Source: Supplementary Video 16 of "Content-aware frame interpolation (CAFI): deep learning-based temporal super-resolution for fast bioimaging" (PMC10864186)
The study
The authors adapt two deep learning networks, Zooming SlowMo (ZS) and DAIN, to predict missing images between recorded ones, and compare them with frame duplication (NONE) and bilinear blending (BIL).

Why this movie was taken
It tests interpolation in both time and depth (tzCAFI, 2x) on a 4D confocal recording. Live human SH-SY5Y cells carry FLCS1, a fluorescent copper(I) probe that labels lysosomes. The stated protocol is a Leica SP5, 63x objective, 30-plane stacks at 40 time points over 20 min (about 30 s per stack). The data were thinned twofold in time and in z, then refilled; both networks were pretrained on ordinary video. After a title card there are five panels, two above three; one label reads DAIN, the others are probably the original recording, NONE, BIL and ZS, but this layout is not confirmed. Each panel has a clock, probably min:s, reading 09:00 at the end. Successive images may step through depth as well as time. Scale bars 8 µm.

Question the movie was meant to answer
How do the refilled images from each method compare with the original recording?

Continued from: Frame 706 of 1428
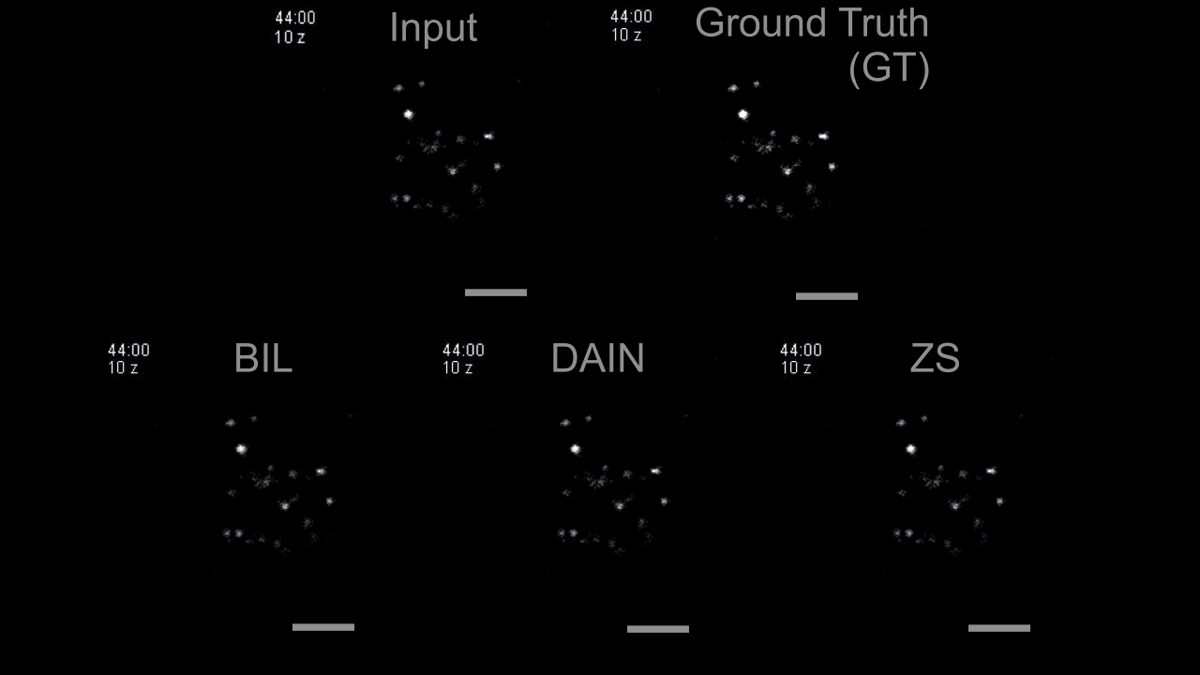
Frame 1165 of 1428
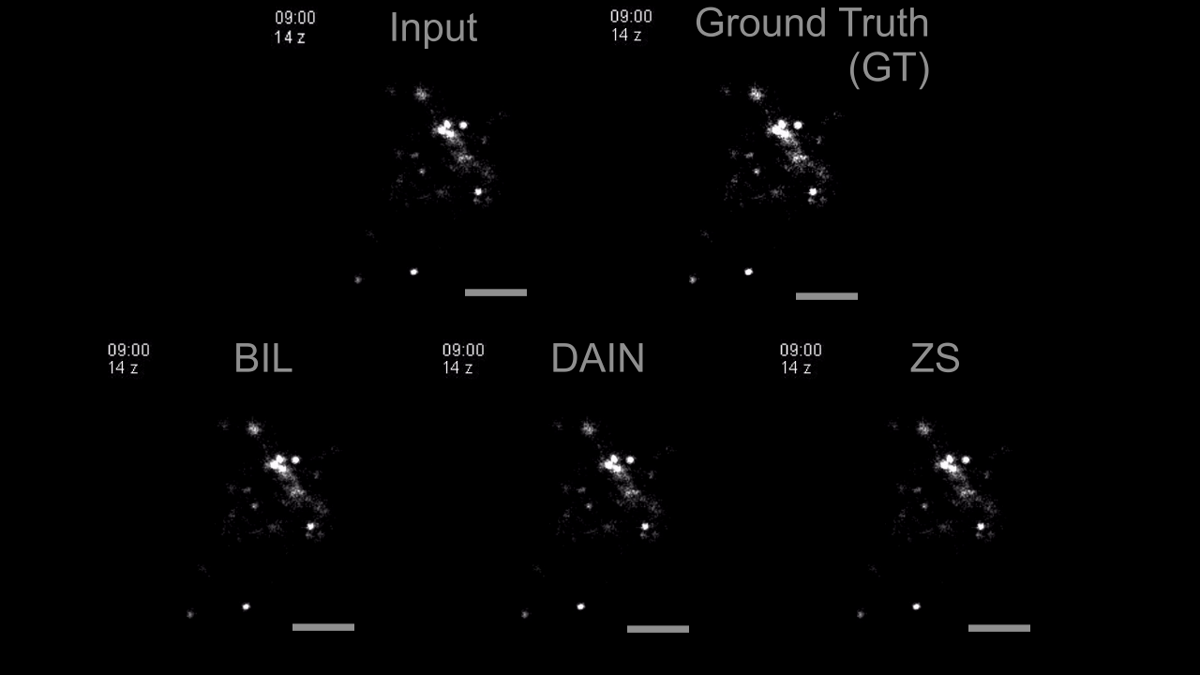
The lysosomes prove to be layered in depth: each plane holds a different subset. Playback first runs backward at 10 z from 44:00 to 09:00, so the bodies that brighten beside the putative nucleus were fading in real time; nothing recovers. In clock order, the brightest lysosome creeps only about 2 µm from 30:00 to 44:00, part of it shared with the soma.

At 09:00 playback stops in time and steps from 10 z to 14 z. Several bright lysosomes crowd at one end of a hazy band about 8 µm long across one side of the soma. The haze probably comes from small, moving or out-of-focus lysosomes. In other cells dynein gathers them near the centrosome, but no marker confirms that here. Small dim bodies lie across the former gap, as if this plane passes over or under the nucleus. Two compact bodies about 7 µm apart lie beyond the soma, perhaps in a process at this depth.

These planes belong to one stack, so the change from 10 z to 14 z is optical sectioning and shows neither transport nor copper(I) gain. All panels agree at 14 z.

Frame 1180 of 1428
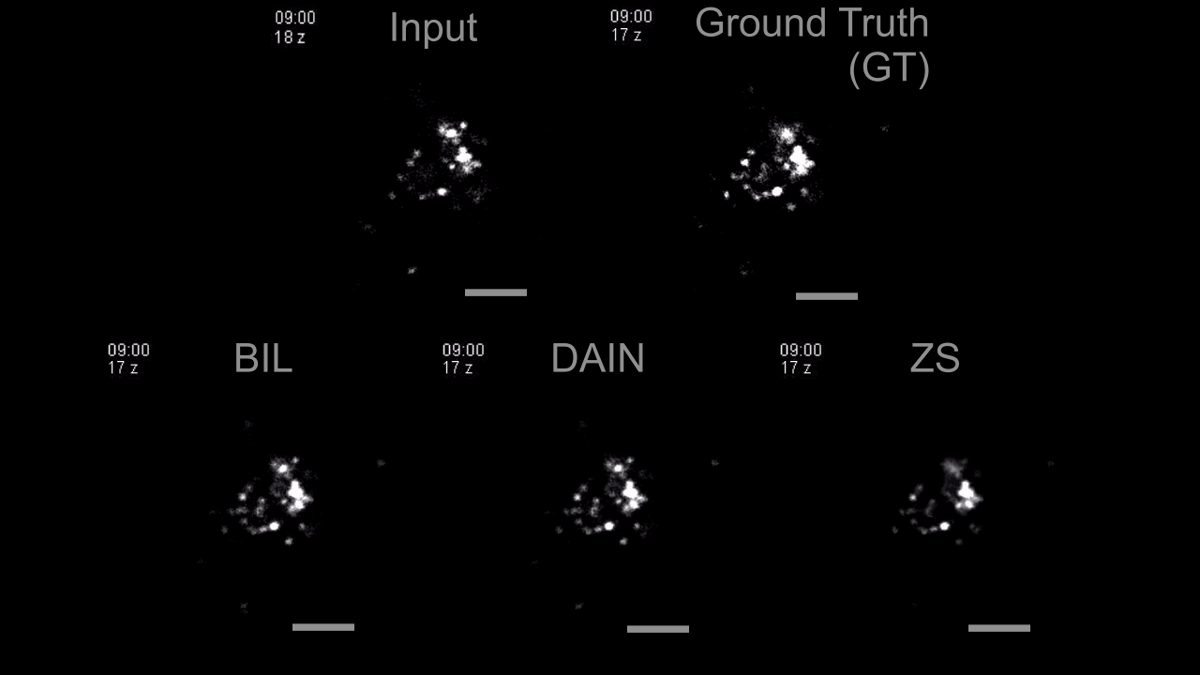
The soma's lysosomes are stacked at different depths, and this series at 09:00 steps from 14 z to 17 z through a single stack. The differences are therefore mostly in depth, with little time for transport. The hazy band resolves into compact bright bodies by 15–16 z, so out-of-focus lysosomes probably explain it better than the small or moving ones I also allowed. At the soma's lower edge one lysosome fades while another, about 4.5 µm away, brightens. Both are visible at 15 z, so these are two organelles and not one that ran. The brighter distal body dims over three planes, as expected for a small, focus-limited lysosome. By 17 z more small lysosomes ring the putative nuclear gap, though some lie within it.

At 17 z Input still shows the 16 z image despite its 18 z label. BIL and DAIN retain most of the small lysosomes, although the upper cluster keeps a compact core that Ground Truth shows as more diffuse. ZS softens that cluster and loses several faint bodies, so it would undercount lysosomes.

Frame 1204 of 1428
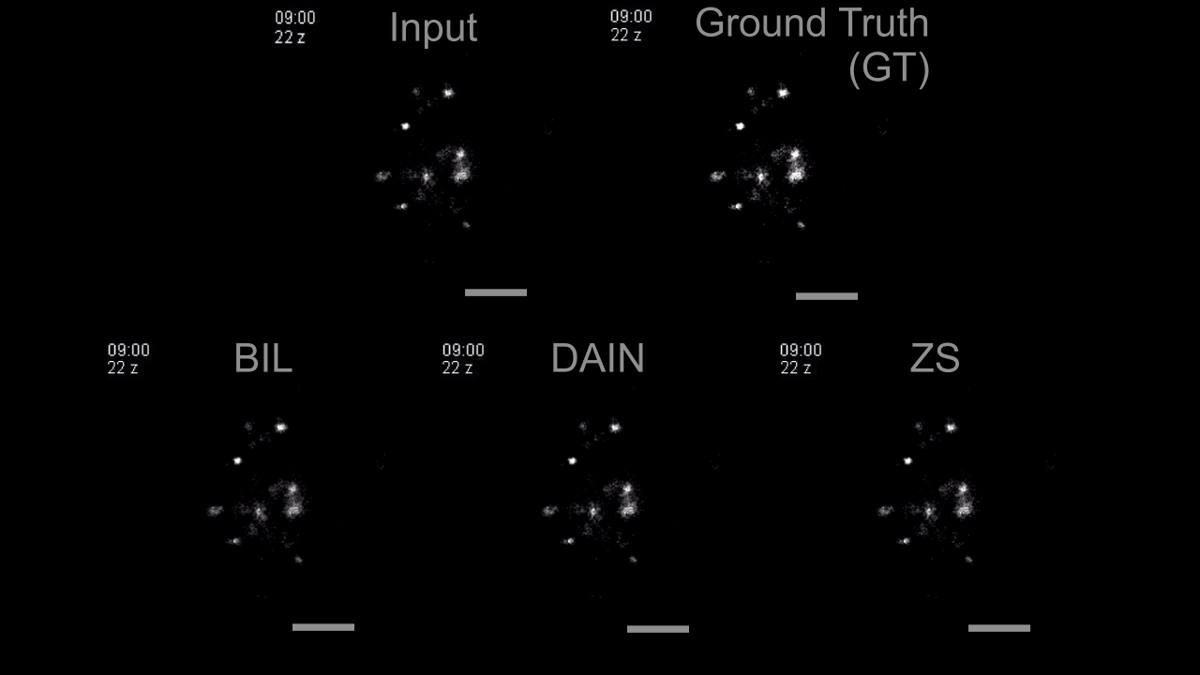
The lysosome population thins as the optical section passes through the soma, so fading here marks depth, not copper(I) loss. At 09:00 the planes step from 17 z to 22 z. Compact lysosomes pack the soma through 20 z, then blur into haze by 22 z, probably because the section is leaving the layer that holds most of them. Two outlying bodies about 7 µm apart sharpen as the soma blurs, arguing against general defocus or bleaching. They may lie in the thin cell margin, a process or a neighbouring cell. Another outlier, on the opposite side, peaks at 19–20 z and is nearly gone by 22 z, as expected for one small organelle.

At 20 z, lysosomes curve around a pocket about 3–4 µm wide, smaller than the earlier gap and perhaps a chance arrangement.

At 21 z, where Input repeats 20 z, BIL and DAIN keep the outliers but misjudge their relative brightness; ZS weakens them and nearly erases the one on the opposite side. Ground Truth is displayed about 30% brighter even where all panels hold the same recorded plane, so slight dimness alone is not lost signal. All agree at 22 z.

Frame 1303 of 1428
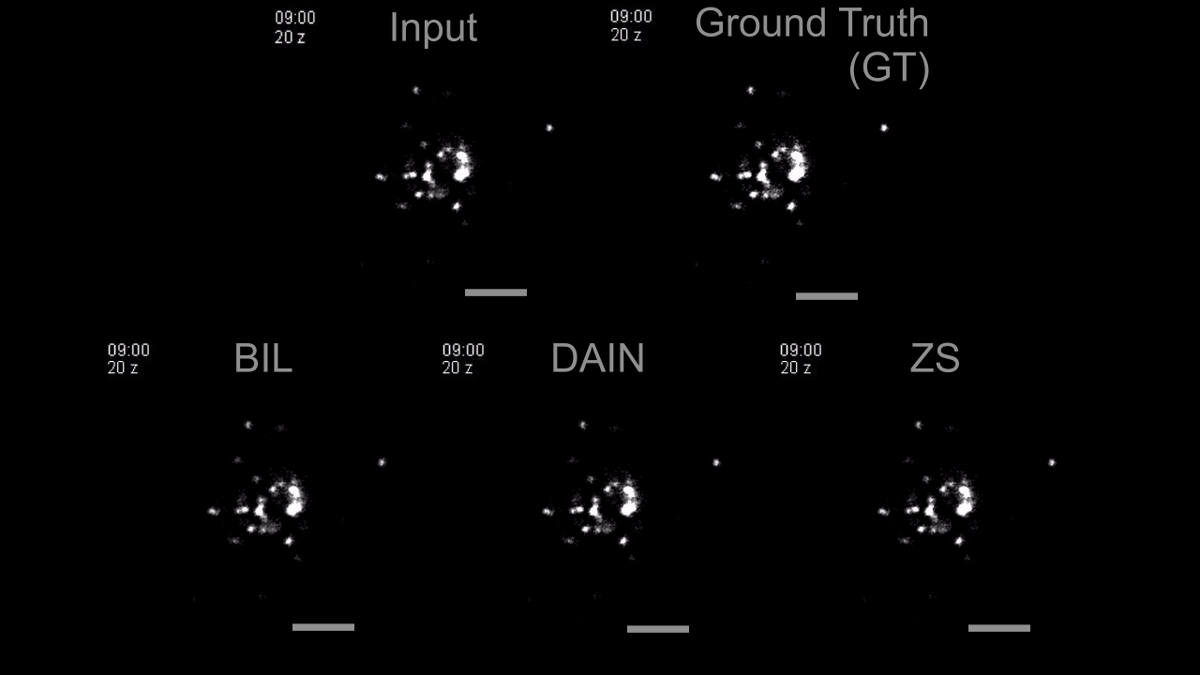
The lysosome population ends near 28 z, where about 1% of the soma's FLCS1 signal remains, before playback steps back through the same 09:00 stack to 20 z. The returning soma lysosomes were there all along, so this is no copper(I) recovery, and the repeated pocket at 20 z is no new evidence for a real structure.

At 24 z, when the soma is only haze, several small lysosomes form a row about 7 µm long, bridging the two outliers seen at 22 z. By 26 z one end has faded and about 4–5 µm of the row remains, as if it slopes through depth. That weakens the idea of unrelated outliers and favours one thin process or cell margin, perhaps with lysosomes aligned on shared microtubules; no tubulin or membrane marker confirms it.

On the way back, near 22 z, Input and Ground Truth differ because Ground Truth still shows 23 z, the label probably running a plane ahead. BIL and DAIN keep the faint soma signal and row better than ZS, which loses the dimmest lysosomes. All agree at 20 z.

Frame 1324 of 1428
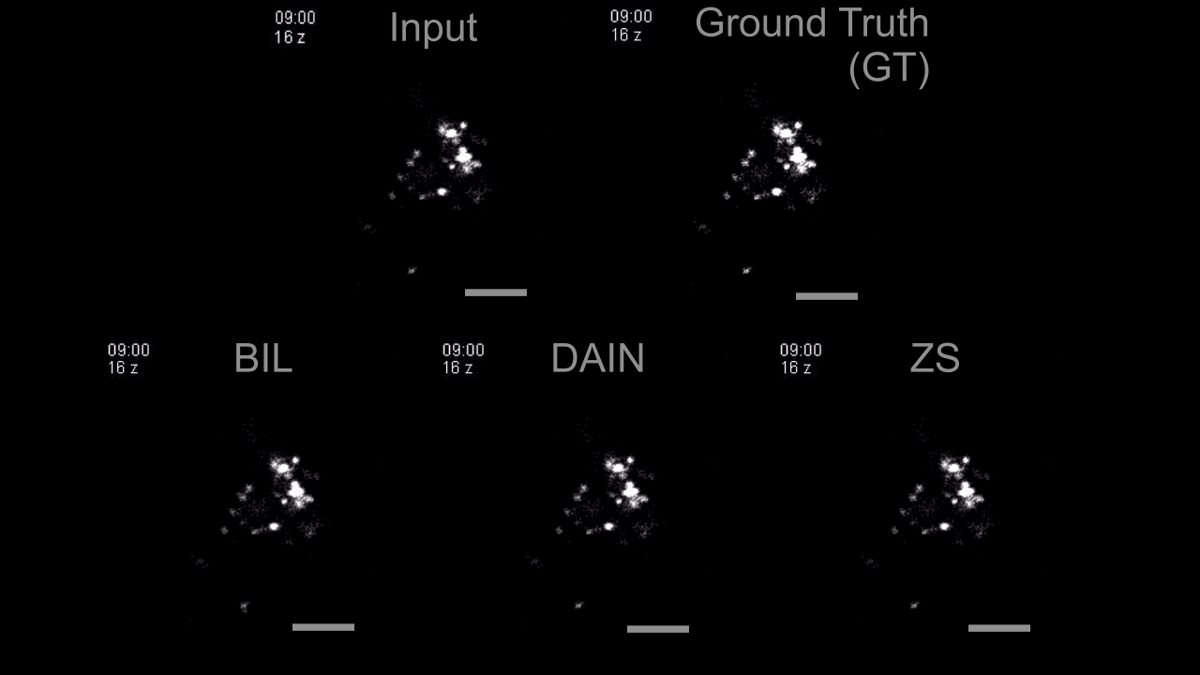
The lysosomes are being re-sectioned, not transported: playback steps back through the same 09:00 stack from 20 z to 16 z, so differences between planes show depth. The upper soma cluster is only haze at 18 z, then sharpens into compact lysosomes by 16 z, while the outlier beyond the soma, bright at 19–20 z, is gone by 16 z. A distal body on the opposite side becomes visible at 17 z and sharpens at 16 z. Such short depth ranges suit small, separate organelles. The pocket outlined at 20 z is not maintained through these planes, which favours a chance arrangement over a vacuole or other stable structure.

At 19 z, Input carries the 18 z image despite its 20 z label, so it under-reports the outlier. BIL and DAIN recover it partly and keep most small soma lysosomes. At 19 and 17 z, ZS merges or loses several, making the population look sparser. All panels agree at 16 z.

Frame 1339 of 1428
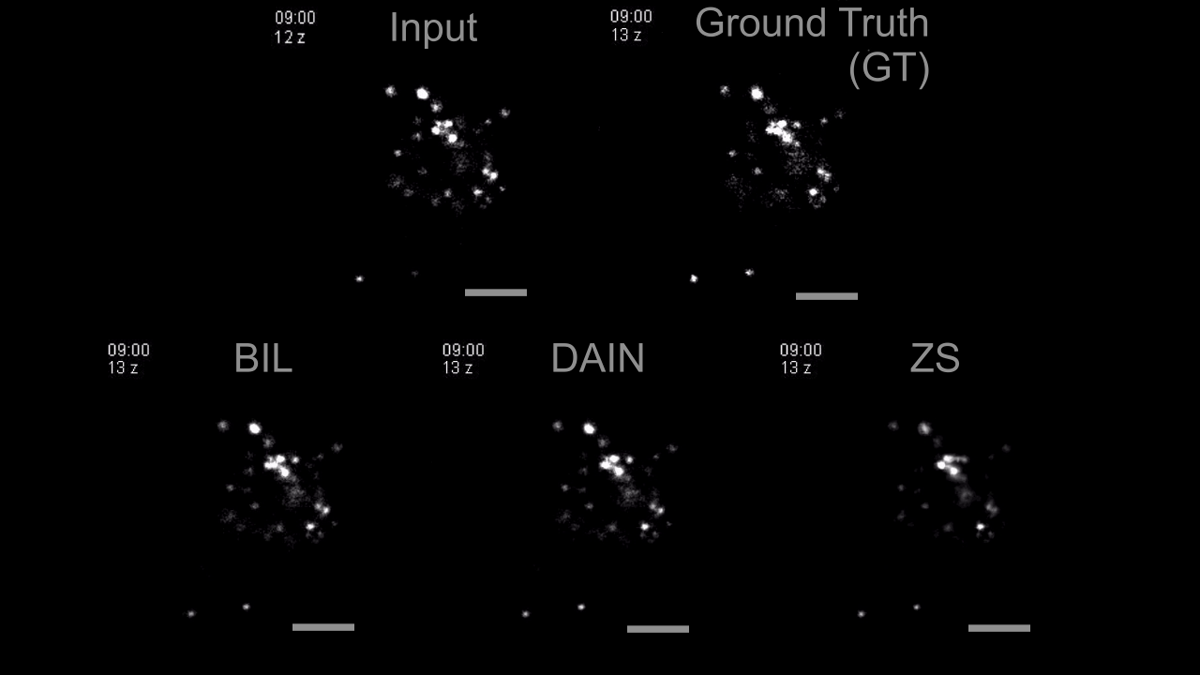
The same lysosomes are being re-sectioned as playback steps from 16 z to 13 z at 09:00. The compact right-hand soma cluster at 16 z fades into a hazy band by 14 z, supporting out-of-focus lysosomes as the cause. By 13 z a bright lysosome sharpens at the soma's upper edge, with small ones spread along the opposite side. It may be one of those tracked at 10 z, but its identity is unproven.

The two distal lysosomes, about 7 µm apart, sit at different depths. One is brightest around 14–15 z and fades by 12 z, while the other is faint at 14 z and bright at 13 z. A process tilted through the section would explain this, as would separate heights in a thicker margin.

At 13 z BIL and DAIN keep both but reverse their relative brightness, underestimating the one that Ground Truth shows strong there; ZS dims both and weakens the upper-edge body. Refilled brightness therefore should not be read as copper(I) content.

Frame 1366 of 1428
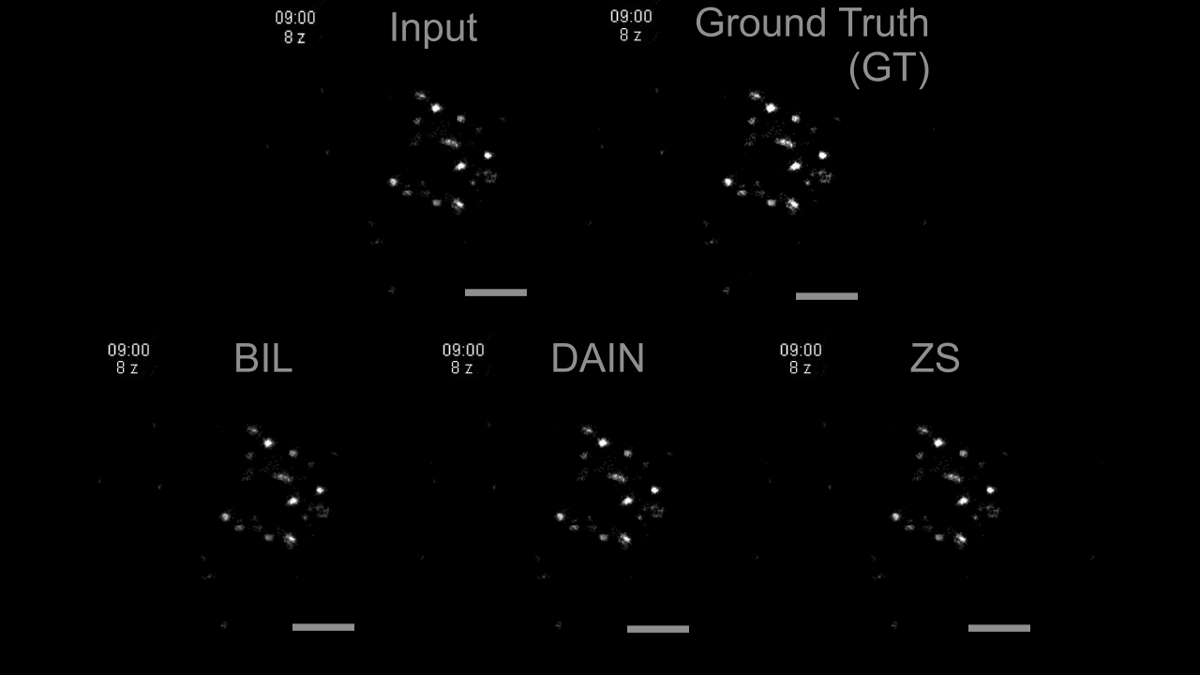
The lysosomes form a ring around a lysosome-poor core, now seen as playback steps from 13 z to 8 z at 09:00. Lysosomes sharpen along the core's lower border by 10 z. At 8 z fewer remain, but they still outline a gap roughly 7–8 µm across. Unlike the pocket at 20 z, this gap recurs across planes, strengthening the case for a nucleus, although nothing labels it.

The bright upper-edge body at 13 z stays in place through 10 z, with a small body on its outer side and a neighbour about 2.5 µm away. That arrangement makes it probably the lysosome tracked earlier at 10 z. It is faint by 8 z, while the neighbour stays bright, so the pair is offset in depth.

Both distal lysosomes fade by 10 z, one after the other: depth again, not copper(I) loss.

At 11 z, once Ground Truth's brighter display is allowed for, BIL and DAIN keep the lower-border lysosomes at nearly their recorded brightness and slightly over-retain a distal one; ZS dims several to about 60%. All three underestimate one small body at the soma's side, ZS almost erasing it. All panels agree at 8 z.

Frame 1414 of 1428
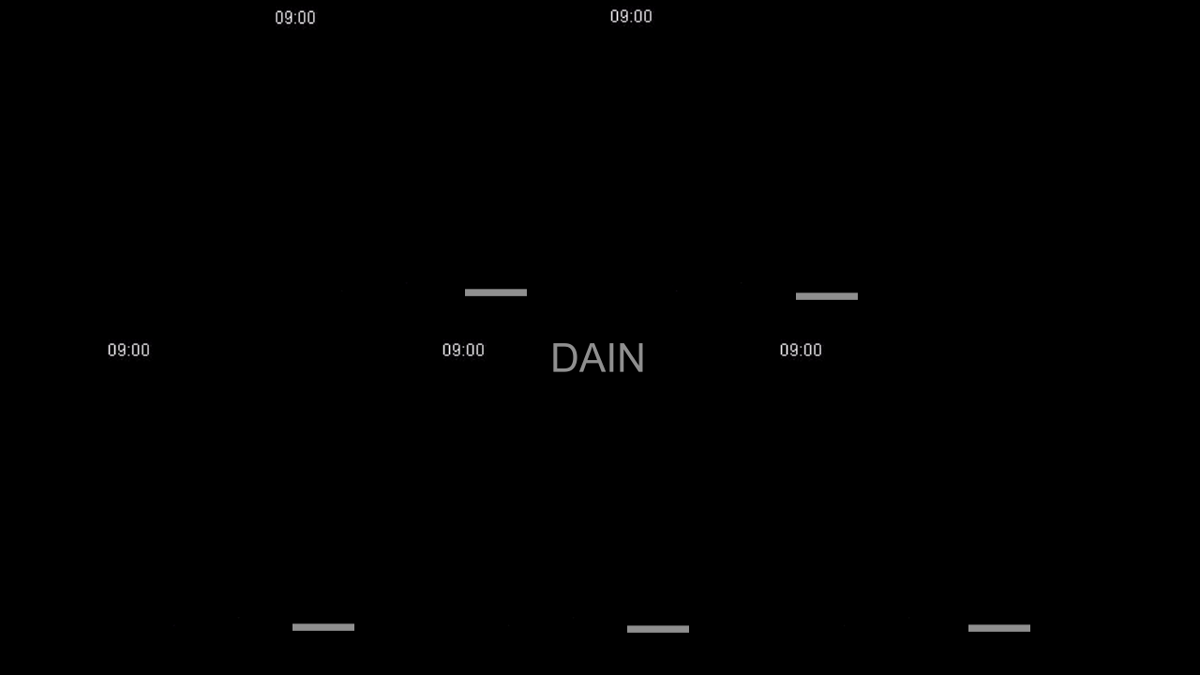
The soma's lysosomes give out as the section moves from 8 z to 0 z at 09:00, while others appear lower and farther out. The steep loss between 8 z and 6 z fits leaving the cell body, not copper(I) loss. A small body just beyond the soma sharpens at 5 z, and by 4 z the main signal lies in a few faint lysosomes farther out, reaching about 9 µm beyond it. This outward shift suggests a thin margin or process sloping through depth, though a neighbouring cell would look similar.

No lysosomes clearly fill the core as the ring fades, so it looks open on this side. A nucleus close to the cell surface would explain that, but remains unlabelled.

Signal is almost gone by 2 z, so the stack contains both ends of the lysosome population; only the text fades afterward. At 7 z, DAIN best preserves the soma lysosomes, BIL dims them, and ZS loses the most.

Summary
Lysosomes in this SH-SY5Y cell, reported by FLCS1, keep a stable perinuclear distribution while individual organelles pause, jiggle and make short excursions. In other cells, kinesin and dynein drive such movements along microtubules [PMC9452499]. At 10 z, from 00:00 to 48:00, a cluster about 14 by 17 µm surrounds a lysosome-poor region, probably the nucleus. The brightest lysosome moves outward about 1.5 µm by 04:00, returns toward its neighbour by 11:00, separates again by 17:00 and jumps about 2 µm back between 24:00 and 25:30, while the soma hardly shifts. A distal body runs about 5 µm outward from 33:30 to 35:00, possibly in a process, and then converges with another. Signal in this plane is steady until about 12:00, then falls steadily to about a fifth by 48:00, with nearly all lysosomes dimming; bleaching or slow focal drift fits, and copper(I) loss is unproven. Playback then runs backward, so apparent recovery is not real.

At 09:00 the movie steps through depth. Lysosomes fill 9–20 z, as a ring near 10–12 z and a one-sided crowd near 14–20 z, and are almost absent by 28 z and 2 z. Changes there reflect position, not copper(I). Two recorded stacks pass per clock minute, which fits the 30 s interval, so the clock probably reads minutes and seconds and the recording outlasts the stated 20 min.

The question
The movie answers partly. Recorded and refilled images alternate, and in refilled ones every method usually matches Ground Truth better than repeating an image. In time, median correlation with Ground Truth over 48 refilled images is 0.82 for Input, 0.87 for BIL and ZS and 0.88 for DAIN. BIL leaves a ghost around 04:00 (notes to frame 118) and smears the distal pair at 38:00 (frame 529), where DAIN and ZS place it well. In depth, over ten planes, BIL and DAIN tie at 0.95, above ZS at 0.91 and Input at 0.88; ZS loses roughly a quarter of the signal, mainly faint lysosomes, as at 17, 21 and 7 z (frames 1180, 1204, 1414). At 13 z BIL and DAIN misjudge relative brightness (frame 1339). DAIN is therefore the best compromise, by a small margin over BIL. Agreement at frames 70, 706 and 1303 reflects retained images. Ground Truth is displayed about 30% brighter than the other panels, so overall dimness is no fault of a method. NONE is unlabelled, though Input behaves like duplication. One cell, with compressed and saturated video, prevents a firm ranking.

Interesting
1. The brightest lysosome reverses while its neighbour barely moves (04:00–11:00), and later they move oppositely. This could mean a switch between kinesin and dynein; confident it is independent motion, less so about motors. Test with subsecond volumetric tracking, labelled microtubules, and dynein or kinesin-1 inhibition.

2. At 24 z, small lysosomes form a row about 7 µm long as the soma fades to haze. They may share a microtubule track in a thin process or margin. The row is clear, but its cause is low confidence; a neighbouring cell is possible. Test with membrane and tubulin labels.

3. Bright lysosomes crowd one side of the soma at 14–20 z. This could be a dynein-gathered pool near the centrosome, or larger, copper-rich organelles. The crowding is clear, the explanation low confidence, and saturation prevents ranking copper. Test with pericentrin and LAMP1 labels, unsaturated imaging with a copper-insensitive control dye, and copper chelation or supplementation.

